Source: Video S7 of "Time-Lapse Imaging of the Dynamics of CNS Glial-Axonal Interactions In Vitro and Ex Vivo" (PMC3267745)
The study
The authors film how oligodendrocyte-lineage cells interact with axons, in mouse spinal cord cultures and in explanted spinal cords of shiverer mice (Mbp mutants lacking normal CNS myelin) that had received GFP-labelled mouse neurospheres.

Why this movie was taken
It is the live ex vivo part, using a Thy1-CFP shiverer host so that cells and axons are seen together. Green is GFP in transplanted cells; blue is CFP in host axons. The text and figure legend say cytoplasmic GFP, 15 days after transplantation; the video caption says membrane-targeted (farnesylated) GFP, so the label is uncertain. Single panel: two-photon z stacks (1 µm steps) shown as a 3D rendering, apparently the smoothed Imaris blend view; whether the solid smooth blue shapes mark axon or computed overlap is not stated. Scale bar 7 µm. Four frames; the printed clock runs from 0 to 2 min 28.6 s in the frames supplied, although the related figure legend mentions 20 min.

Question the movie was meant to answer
How, if at all, do the processes of a transplanted cell change over time in relation to nearby axons?

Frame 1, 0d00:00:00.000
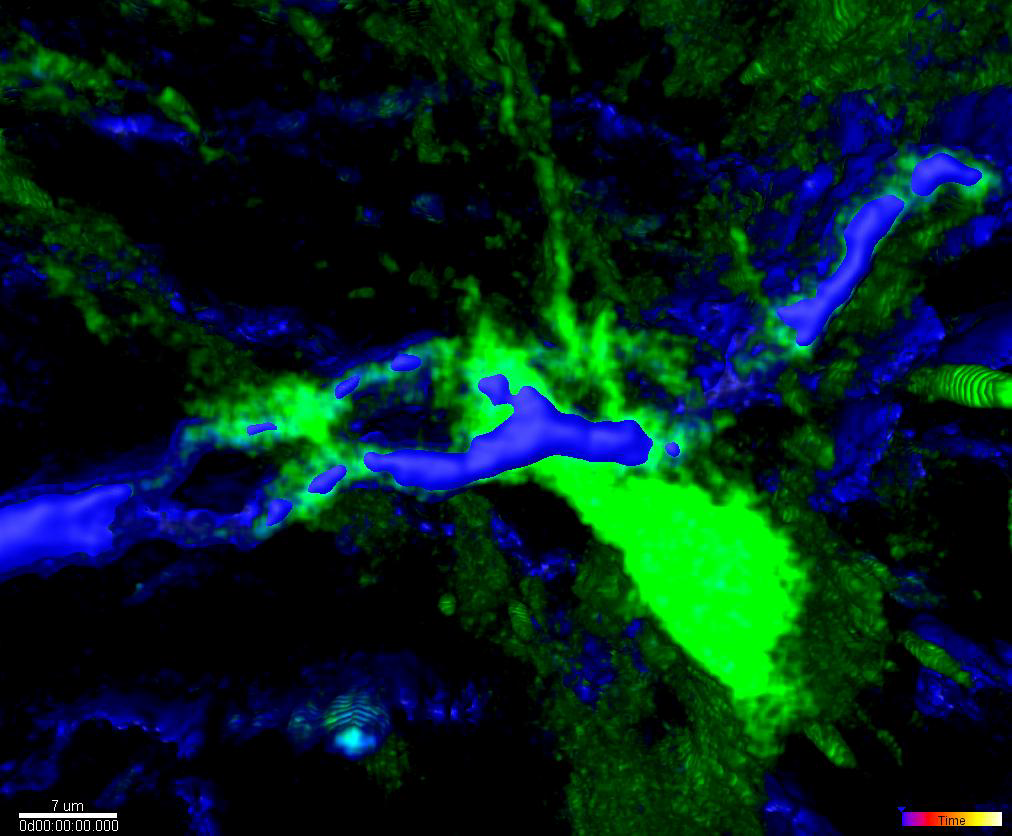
A transplanted neurosphere-derived cell is in close apposition to axons of a living shiverer spinal cord, where host oligodendrocytes lack functional Mbp and cannot compact normal myelin. GFP marks the donor cell and Thy1-driven CFP the host axons. In other work, oligodendrocyte-lineage cells extend and retract actin-rich processes to sample axons, stabilise some contacts, then spread membrane and wrap; neuronal activity and adhesion can bias that choice. The movie asks whether such processes change over minutes beside axons.

At this starting point the cell is polarised: a GFP-rich soma, roughly 20 µm long, tapers into a broad stalk that meets a CFP-associated structure. Beyond that contact, GFP spreads into irregular patches along neighbouring CFP-positive profiles, and thinner processes extend away, one for about 20 µm. The patches flanking the axons fit a cell exploring or beginning to ensheath them, but one time point cannot separate these, and no wrapping is resolved. The solid smooth shapes may be axon or computed overlap, so their gaps need not be breaks in an axon. The cell's lineage is open. An oligodendrocyte-lineage cell would fit these axonal patches, but neurospheres grafted into shiverer cord also gave astrocytes, which prevailed near the injection site, and cultured astrocyte processes also associate closely with axons (PMC4024314).

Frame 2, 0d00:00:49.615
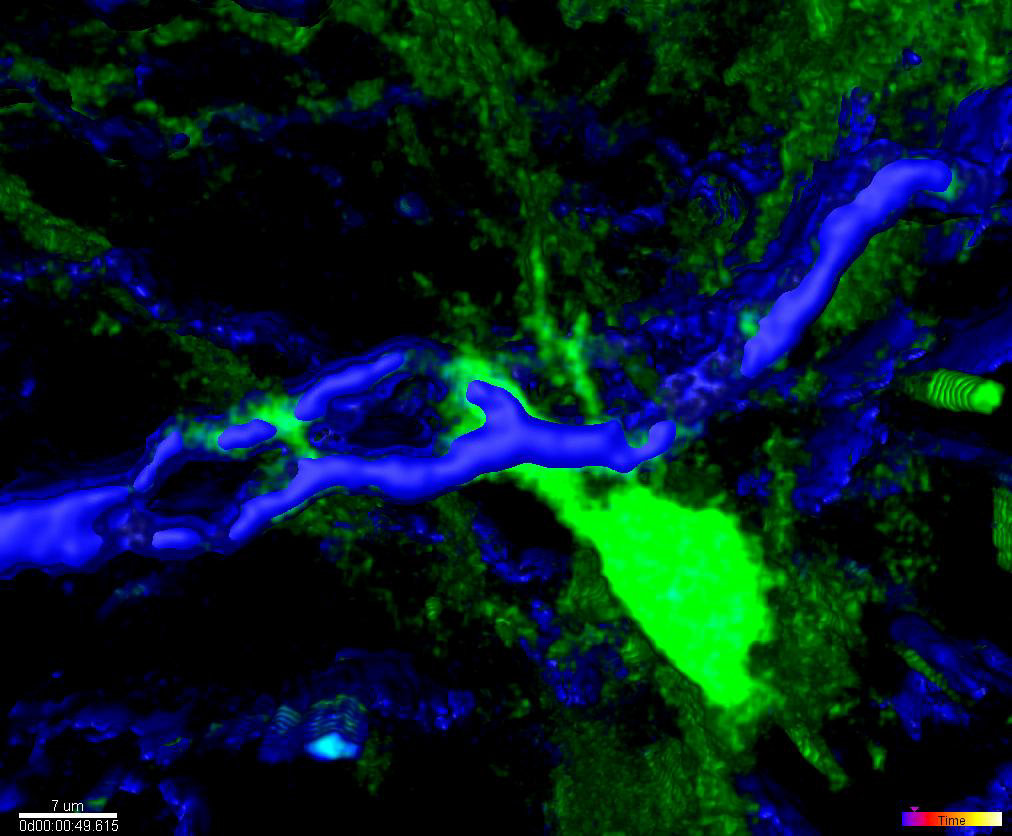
The transplanted cell's contact with the axons persists over these 50 seconds, but its fine periphery appears to be remodelling. The GFP-rich patches flanking the axons beyond the contact shrink and break up, the outer part of the long thin process fades into the background haze, and the stalk narrows from about 7 to 4 µm where it meets the soma as a gap opens between part of the soma and the axon. Local retraction driven by actin turnover could probably do this within a minute, and would fit a cell still sampling axons rather than one with a settled sheath. Retraction is not proven, however: a small focal or intensity shift could dim thin processes, and the spreading solid shapes cover over a quarter of the patch area lost along the forked axon track.

The main body of the soma keeps its width; its displacement of just under 2 µm is shared by the axons and other host structures, so tissue drift is likelier than migration. The solid segments now join along existing CFP tracks. Axons would not fuse this fast, and the thick segment with little GFP beside it favours bright CFP axon over computed overlap. Wrapping remains unresolved.

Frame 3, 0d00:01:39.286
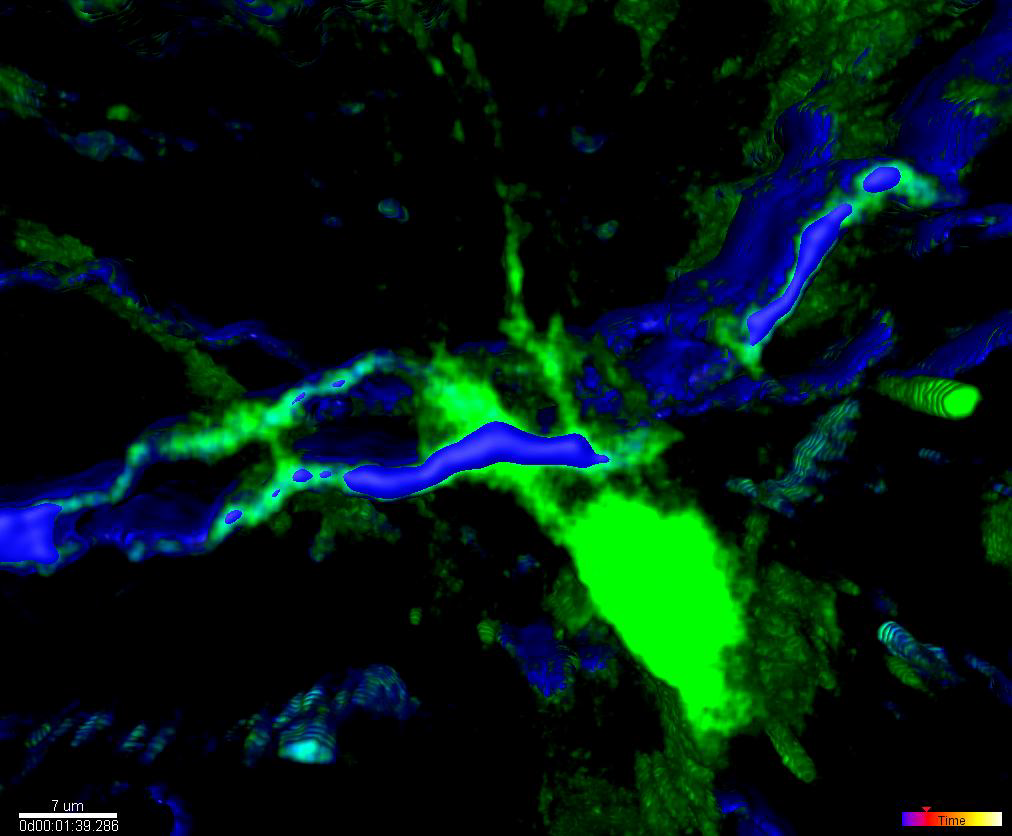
The transplanted cell keeps its axonal contact, and its GFP is now seen running along several host axon tracks, as in an oligodendrocyte-lineage cell aligning membrane with axons, although astrocyte processes can align too. GFP lines both branches of the forked CFP-positive track and borders the more distant axon segment, while a larger GFP-rich patch sits beyond the stalk's contact. Much of this gain need not be new membrane: over half of the GFP regained along the fork appears where the solid shapes have drawn back and no longer hide it.

The thin process is traceable again as separate beads reaching roughly 20 µm, with a break midway, as the haze around it clears. Diffuse background drops by more than half across the field in this interval, a change in acquisition or display. That better explains the apparent recovery than rapid regrowth, and weakens my earlier retraction reading, though local remodelling may contribute. The stalk regains some signal only at its axon end; its junction with the soma stays as narrow as before. The far tip of the soma, away from the axons, brightens without advancing.

The soma's shift of roughly 2 µm is shared by neighbouring structures, again favouring drift. The solid shapes shrink to islands, several rimmed by GFP, which reopens the overlap possibility; axon breakage is not implied. No circumferential wrap is resolved.

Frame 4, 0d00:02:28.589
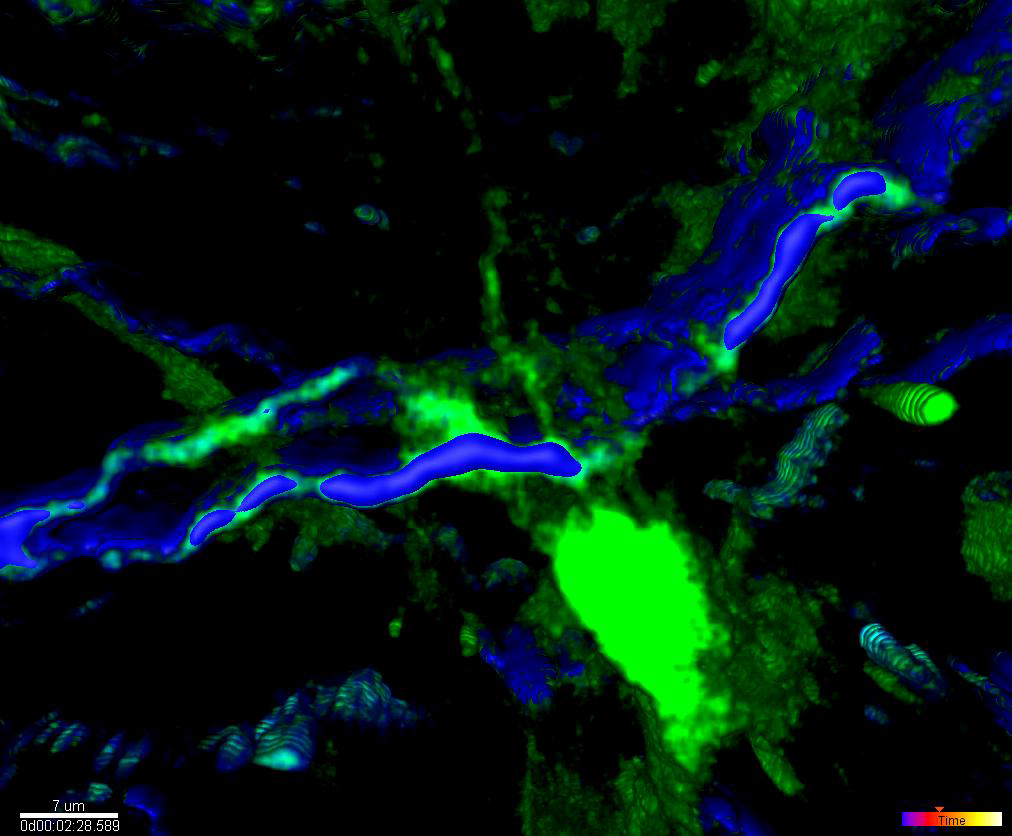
The transplanted cell keeps its axonal associations, but its GFP becomes unevenly distributed: the stalk joining its soma to the axon fades to a dim bridge, its thinnest so far, while the far end of the soma, away from the axons, brightens further. GFP remains beyond the contact and along both branches of the forked axon track, so the cell's distal territory has not withdrawn, although these patches also dim, losing over a third of their bright area, and the long thin process dims without clearly shortening.

Local thinning of the stalk, with cytoplasm or membrane shifting toward the far end of the soma, is possible. A slight change in the depth or tilt of the sampled tissue could produce the same gradient along the cell. Uniform signal loss fits less well, because one end of the soma gains GFP and a bright host structure nearby stays steady. The stalk's fading also continues a narrowing seen at 50 seconds that recovered only at its axon end.

The soma and axons again shift together by about 2 µm, fitting tissue drift. The solid shapes lengthen along the same tracks after shrinking earlier; this reversal suggests a rendering threshold rather than axonal growth.

Across two and a half minutes, the contacts look more stable than the processes' apparent outlines. That persistence does not show settled contacts, since transient oligodendrocyte-axon contacts in zebrafish can last about 5 to 15 minutes (PMC11150666). Neither net process growth nor wrapping is established, leaving sampling and early ensheathment both possible.

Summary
Shiverer oligodendrocytes lack functional Mbp and cannot compact normal myelin, so transplanted cells can meet axons still available for ensheathment. In other work, oligodendrocyte-lineage cells sample axons with actin-rich processes before stabilising some contacts and wrapping.

At 0 s, a GFP-positive donor cell reaches CFP-associated axon tracks through a broad stalk, with patches and thin processes beyond. It may be of oligodendrocyte lineage, but neurospheres grafted into shiverer cord also yield many astrocytes (PMC4024314). By 50 s the contact holds, but the peripheral patches shrink, the outer long process fades and the stalk narrows. By 1 min 39 s, GFP borders both branches of a forked axon track, and the long process is traceable again as beads. At 2 min 29 s these distal associations remain but dimmer, while the stalk fades to a faint bridge and the far end of the soma, which began brightening by 1 min 39 s, brightens further.

Soma, axons and other structures shift together by roughly 5 µm overall, indicating tissue drift rather than migration. The cell therefore keeps its axonal associations while its process outlines fluctuate. No completed wrap is resolved.

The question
The movie answers this partly. The clearest result is persistence: in all four frames, the donor cell's GFP stays beside the same axon tracks near the soma, and its distal territory does not withdraw. This does not prove stable contacts, because transient oligodendrocyte-axon contacts in zebrafish can last about 5 to 15 minutes (PMC11150666).

Axonal patches shrink by 50 s, partly recover by 1 min 39 s and dim again by 2 min 29 s. Some of this is masking, since the solid shapes cover the patches as they spread and expose them as they shrink. Background haze also drops by more than half between the second and third frames, so the recovery cannot be read as regrowth. The stalk behaves differently: it narrows, recovers only at its axon end, then nearly fades out. That could be local remodelling or a change in sampled depth. Net extension, retraction or wrapping is not shown. Two and a half minutes is also short for ensheathment, as zebrafish oligodendrocytes accumulate sheaths over about 4 to 8 hours (PMC10198724), and the solid shapes cannot measure contact reliably.

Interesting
First, GFP borders both branches of the forked track and a separate, more distant axon segment, clearest in the last two frames. One cell may be engaging several axons, as oligodendrocytes do. I am moderately confident of the association, less so that all the GFP belongs to this cell. Sparse multicolour labelling or correlative electron microscopy would test both this and wrapping.

Second, at 2 min 29 s the stalk dims most, the distal patches dim less, and the opposite end of the soma brightens. Cytoplasm or membrane may shift away from the stalk while distal contacts remain anchored, or the imaged depth may tilt; confidence is low. Faster raw stacks with a second membrane label, plus photobleaching to test continuity and exchange, would separate these.

Third, the long process leading away from the main contact looks beaded and broken in the last two frames. It could contain cytoplasmic swellings or reflect light-induced stress, or uneven sampling and the lost haze could break its outline; confidence is low. Lower laser dose, calcium imaging and lineage markers such as Olig2 and GFAP would help.

